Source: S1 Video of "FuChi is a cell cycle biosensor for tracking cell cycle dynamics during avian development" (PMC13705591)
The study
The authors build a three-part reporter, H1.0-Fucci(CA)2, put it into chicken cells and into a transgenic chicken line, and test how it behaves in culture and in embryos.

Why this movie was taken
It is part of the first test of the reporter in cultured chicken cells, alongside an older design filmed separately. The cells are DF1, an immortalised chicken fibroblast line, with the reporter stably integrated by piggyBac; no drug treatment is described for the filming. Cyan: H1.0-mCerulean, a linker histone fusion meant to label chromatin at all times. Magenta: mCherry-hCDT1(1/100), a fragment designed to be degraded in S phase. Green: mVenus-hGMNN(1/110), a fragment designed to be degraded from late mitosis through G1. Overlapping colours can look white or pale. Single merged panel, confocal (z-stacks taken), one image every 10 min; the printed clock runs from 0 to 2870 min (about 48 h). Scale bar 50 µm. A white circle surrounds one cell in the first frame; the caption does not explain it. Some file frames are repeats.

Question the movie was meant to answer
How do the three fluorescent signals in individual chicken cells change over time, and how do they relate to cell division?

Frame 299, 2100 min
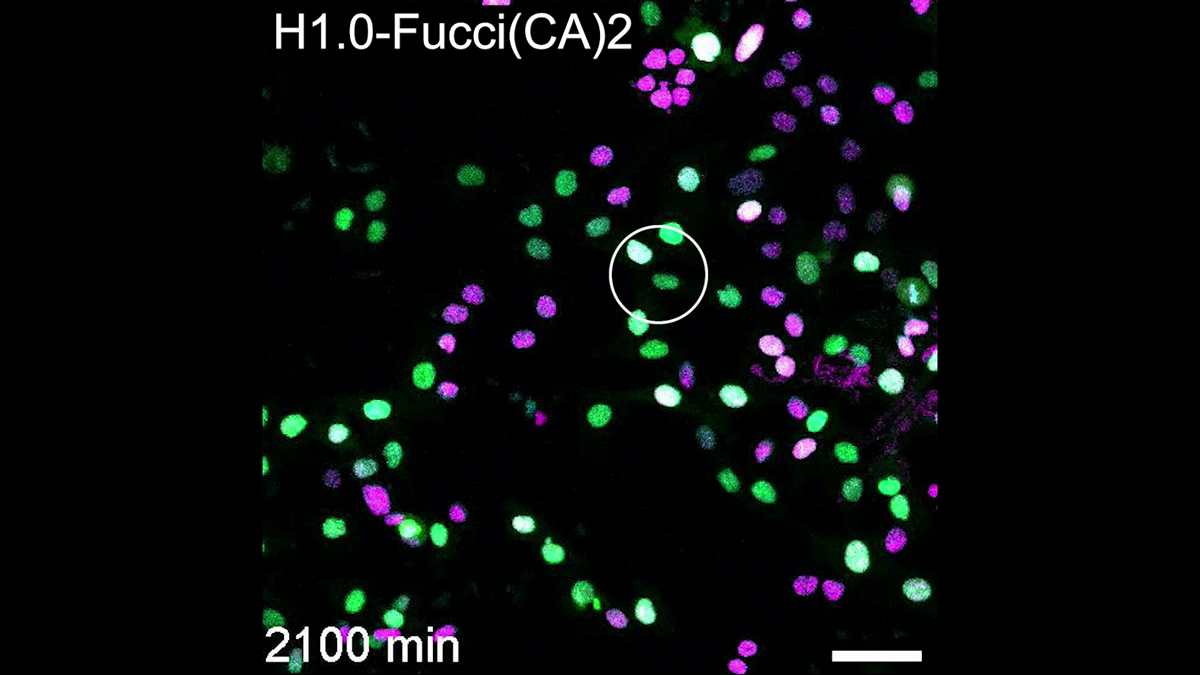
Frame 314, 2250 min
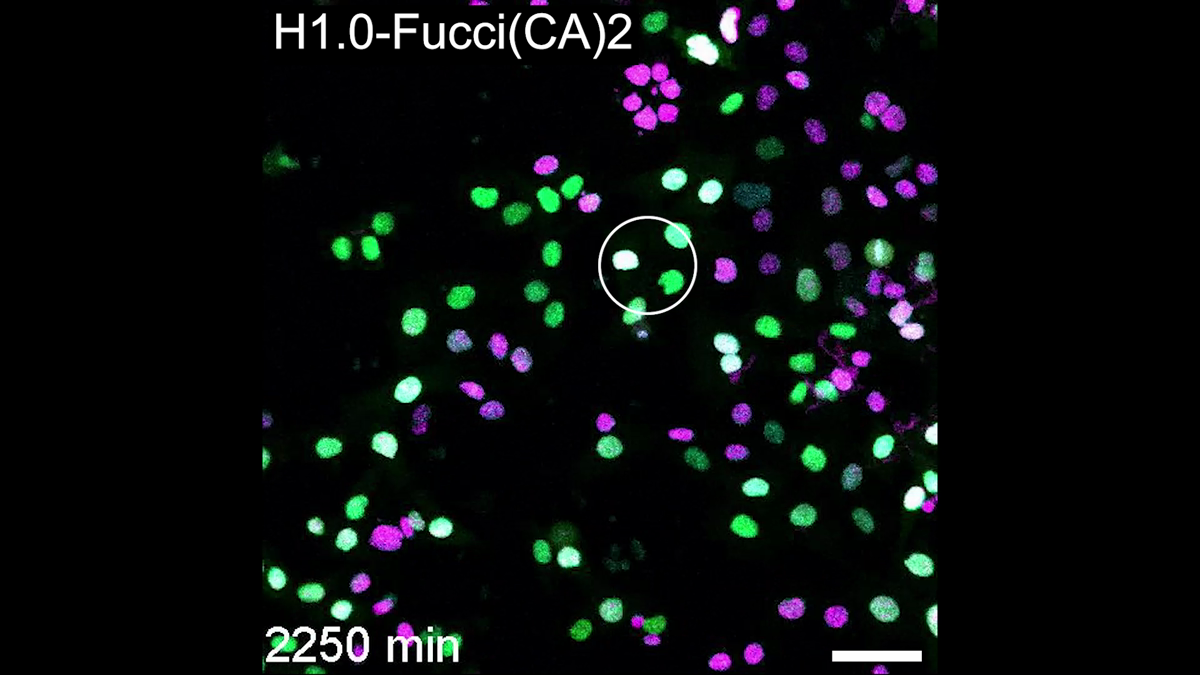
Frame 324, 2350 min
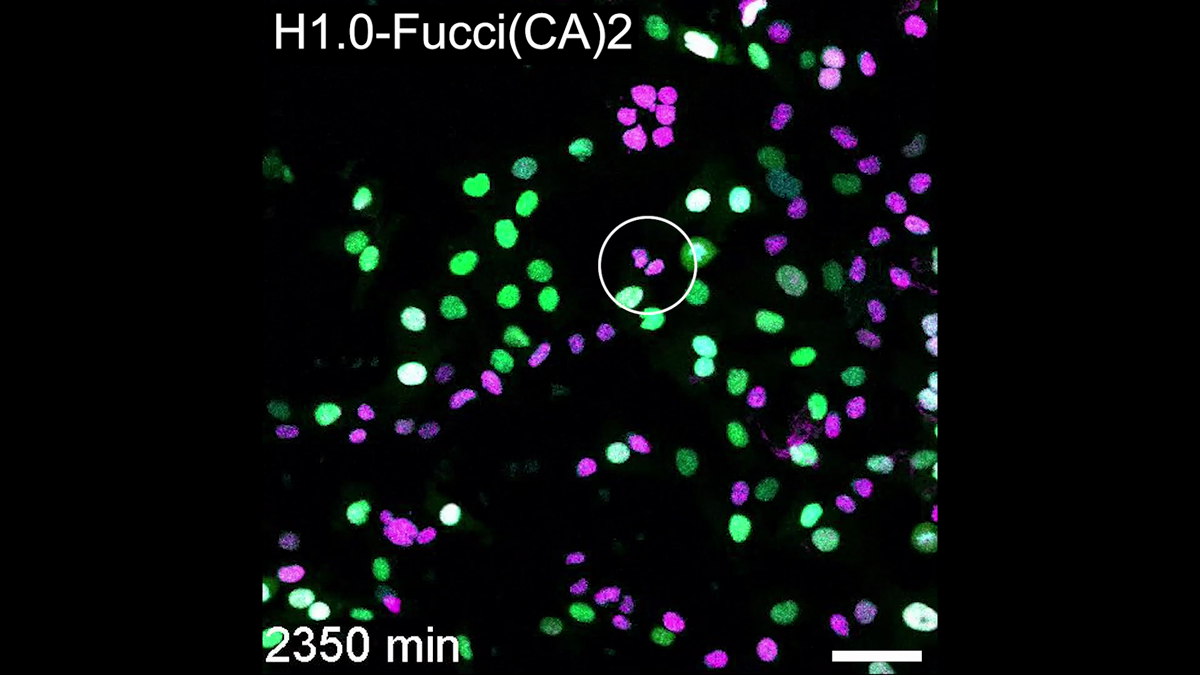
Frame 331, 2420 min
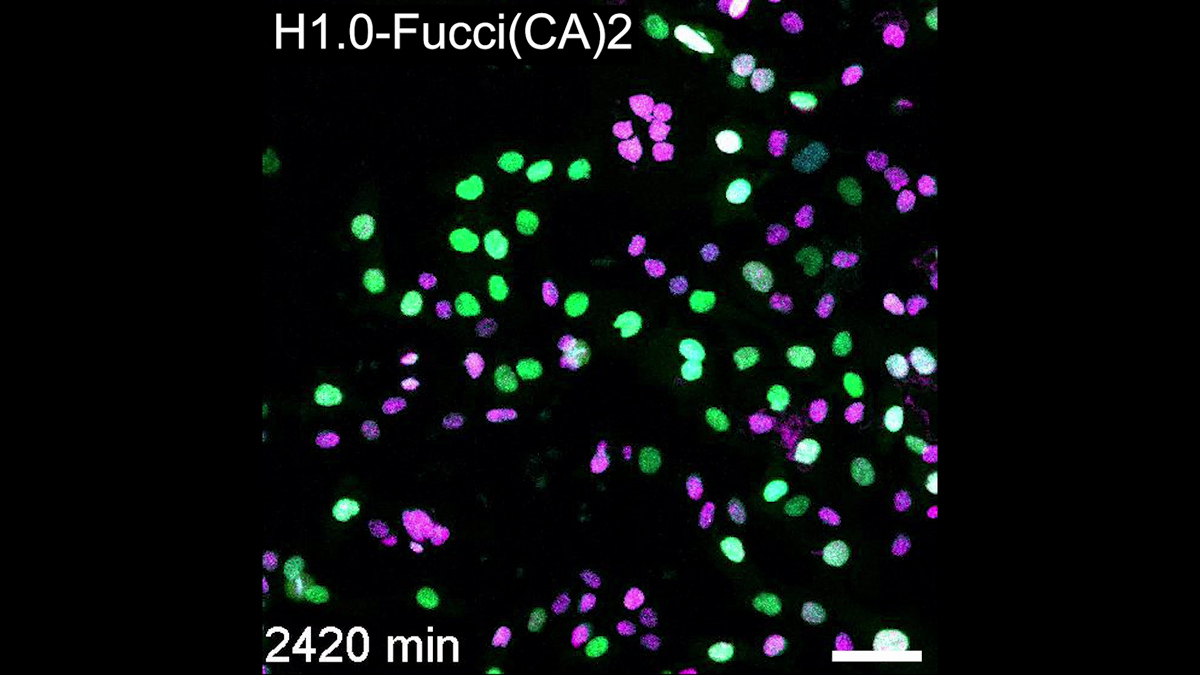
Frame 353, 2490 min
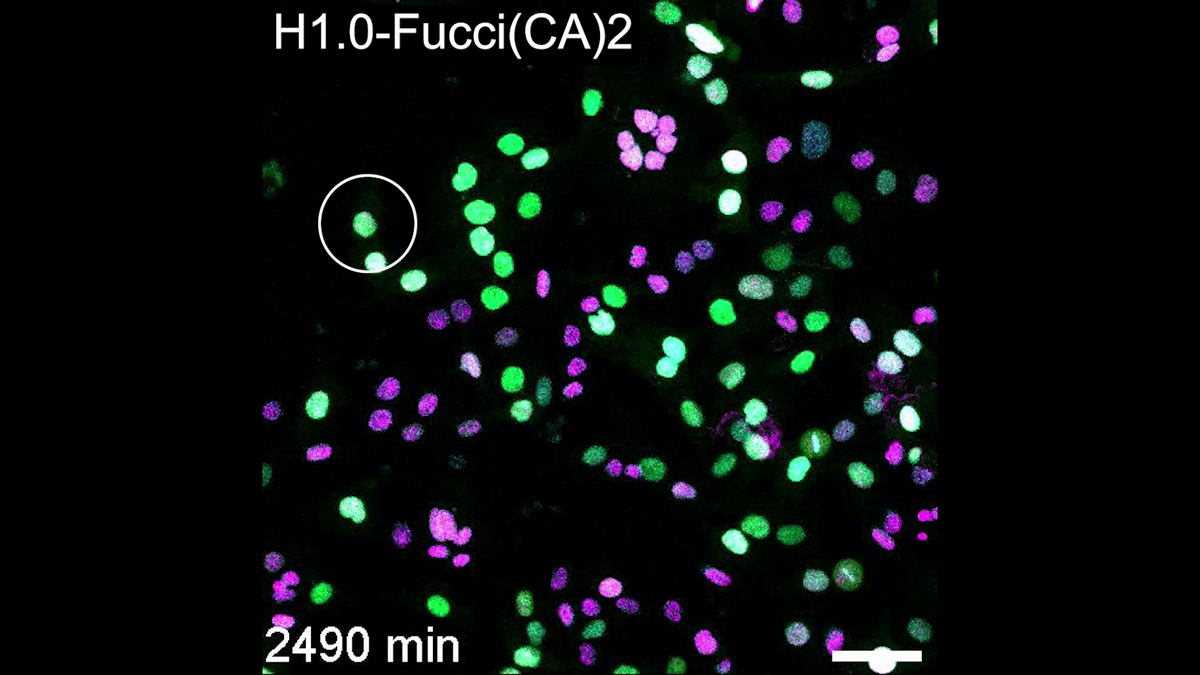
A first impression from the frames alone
A large nucleus loses CDT1 without building much geminin, then regains CDT1 with no visible division. Seen: the nucleus is weakly CDT1-positive at about 2100-2120 min, shows mainly H1.0 with little geminin from about 2240 to 2490 min, is CDT1-positive by 2590 min and strongly CDT1-rich at 2870 min. It stays one large nucleus in every sampled frame and never shows the strong geminin stage of ordinary cells. Known: CRL4-Cdt2 destroys the CDT1 fragment during replication, and APC/C-Cdh1 keeps geminin low. Inference: a round of replication with APC/C still active, then CDT1 return without mitosis, would look like an endocycle or mitotic bypass in a polyploid cell. The large size fits. DNA damage could also trigger CDT1 destruction, and this cell may simply express the geminin cassette poorly. The notes do not describe this cell.

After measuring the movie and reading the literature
A giant nucleus cycles CDT1 with little geminin
One very large chicken cell nucleus lost and regained its CDT1 marker on a normal S-phase schedule while making unusually little of the geminin marker, but the film ends too early to say whether it skipped division.

In a dividing cell the CDT1 fragment vanishes when replication starts, while geminin builds up because the APC/C ubiquitin ligase has been switched off. In this reporter CDT1 also returns in G2, before division. One giant nucleus, in one of three movies measured, breaks the usual pairing.

What could not be tested comes first. There is no DNA label, no measure of APC/C activity, no relative to show whether its geminin reporter works, and no film beyond 2870 min.

The nucleus is followed in every distinct 10-min frame from 1900 to 2870 min. It arrives already CDT1-bright, so its origin is unknown. Its G1 area is about 926 px against a median of 379, and its summed H1.0 is about twice the G1 median, suggesting but not proving polyploidy.

CDT1 falls from about 135 to 14 and is back above 60 after 480 min, an ordinary interval. Geminin 100 min after the fall is the lowest of 41 events, and raw green is lowest too. How low is less certain: 10-25% of normal with a shared zero, 39-44% when each nucleus's own G1 is subtracted, with one of 39 others rising less.

The first reader's mitotic bypass is not shown. CDT1 return is what ordinary G2 looks like here. From CDT1 passing 40 the nucleus lasted 340 min without dividing. Ten divisions that I checked by eye took 100-360 min: nine shorter, one longer. That is late, not outside the range.

Replication itself is uncertain. H1.0 rises 1.87-fold, but ordinary cells vary widely. The nucleus failed to enlarge by 300 min, whereas all 25 others had higher area ratios (median 1.43). That counts against a simple S phase.

Why is geminin low? H1.0, CDT1 and geminin come from one reading frame, and CDT1 is fully bright, so gene silencing is awkward. Continued APC/C-Cdh1 activity, as in Emi1-deficient embryos, and damaged insertions remain about equally likely. Size alone is not sufficient in the one clear comparison, a lobed giant nucleus that turns strongly green.

The sequence did not recur in S2 (0 of 36 events) or S3 (0 of 17). No source-paper passage I found describes it; Fig 2 could not be opened. Drug-induced endoreplication seen with Fucci is known. What remains is one unexplained nucleus. EdU, DNA content, endogenous geminin or cyclin A staining and longer filming would decide it.

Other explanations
1) Ordinary cycle, weak or damaged geminin cassette, cell still in G2 at the end (~0.42). For: geminin starts to rise as CDT1 falls, as in controls; timing is ordinary; end of film lies inside the verified G2 range. Against: a single reading frame with bright CDT1. Untested.
2) Endocycle or G2 exit with APC/C active (~0.22). For: size, low geminin, 340 min without division (longer than 9 of 10), and an apparent geminin fall from ~31 to 11-16 as CDT1 returns. Against: within the ordinary range (1 of 10 longer); no second CDT1 loss; the fall is calibration-dependent and total raw green is nearly flat (56k to 60k); Cdh1 activity never measured.
3) Persistent APC/C activity in S phase but still heading to mitosis (~0.16).
4) CDT1 destroyed by DNA damage without full replication (~0.15). For: the nucleus does not enlarge by +300 min, unlike 25 of 25 others. Against: smooth return at ordinary timing, H1.0 rise.
5) Swap, focus or display artefact (<0.05). Continuous track; raw green gives the same ranking.

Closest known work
Nearest: PMC3277280 (opened, passages), Fucci2 NMuMG cells on etoposide turn green to red without M phase and form large red tetraploid nuclei. Same: Fucci, large CDT1-positive nucleus. Differs: drug-induced, proven by many cells and DNA content, geminin high beforehand, and a Fucci(SA)-type CDT1 fragment.
PMC5755723 (opened, passages): FUCCI-scored mitotic bypass with 14-3-3gamma overexpression.
PMC3474755 (opened, passages): Emi1 loss leaves APC/C-Cdh1 active, with rereplication and larger cells and nuclei; same proposed mechanism, no Fucci trace.
PMC12871375 (opened, passages): drug-induced endocycling after G2 exit.
PMC5177773 (abstract only).
Left as new: one untreated DF1 nucleus whose Fucci(CA) CDT1 falls and returns with reduced geminin, cause unknown. My searches found no match, but they covered titles and abstracts of open papers only.

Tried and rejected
- Mitotic bypass from lack of division: not supported; 340 min is inside 100-360 min of 10 verified divisions. Track 42 (370 min) was removed as an overlap; track 71 (100 min), left out of my earlier range, is included.
- Unscored ordinary tracks kept both signals up to 530, 570 and 1080 min; endings not checked, so not used as G2 lengths.
- Earlier wording of almost no geminin: narrowed, since own-G1 subtraction gives 0.39-0.44 of the median.
- Earlier rosette geminin values of 118-135: withdrawn as a number, because unmixing already gave 82-121 while it was saturated magenta.
- Geminin fall as CDT1 returns: calibration-dependent.
- Late fall in summed H1.0: coincides with saturation.
- Other low-CDT1, low-geminin objects: mostly small nuclei, read as early-G1 daughters, apart from a few unchecked rows.
- S3 hit: a track jump. A very large S3 nucleus stayed CDT1-high.
- S2 weak-geminin nucleus: its neighbour becomes strongly green (sisterhood inferred), but it is the other reporter and CDT1 never returns.
- The 40 control events were detected automatically and not each checked by eye.

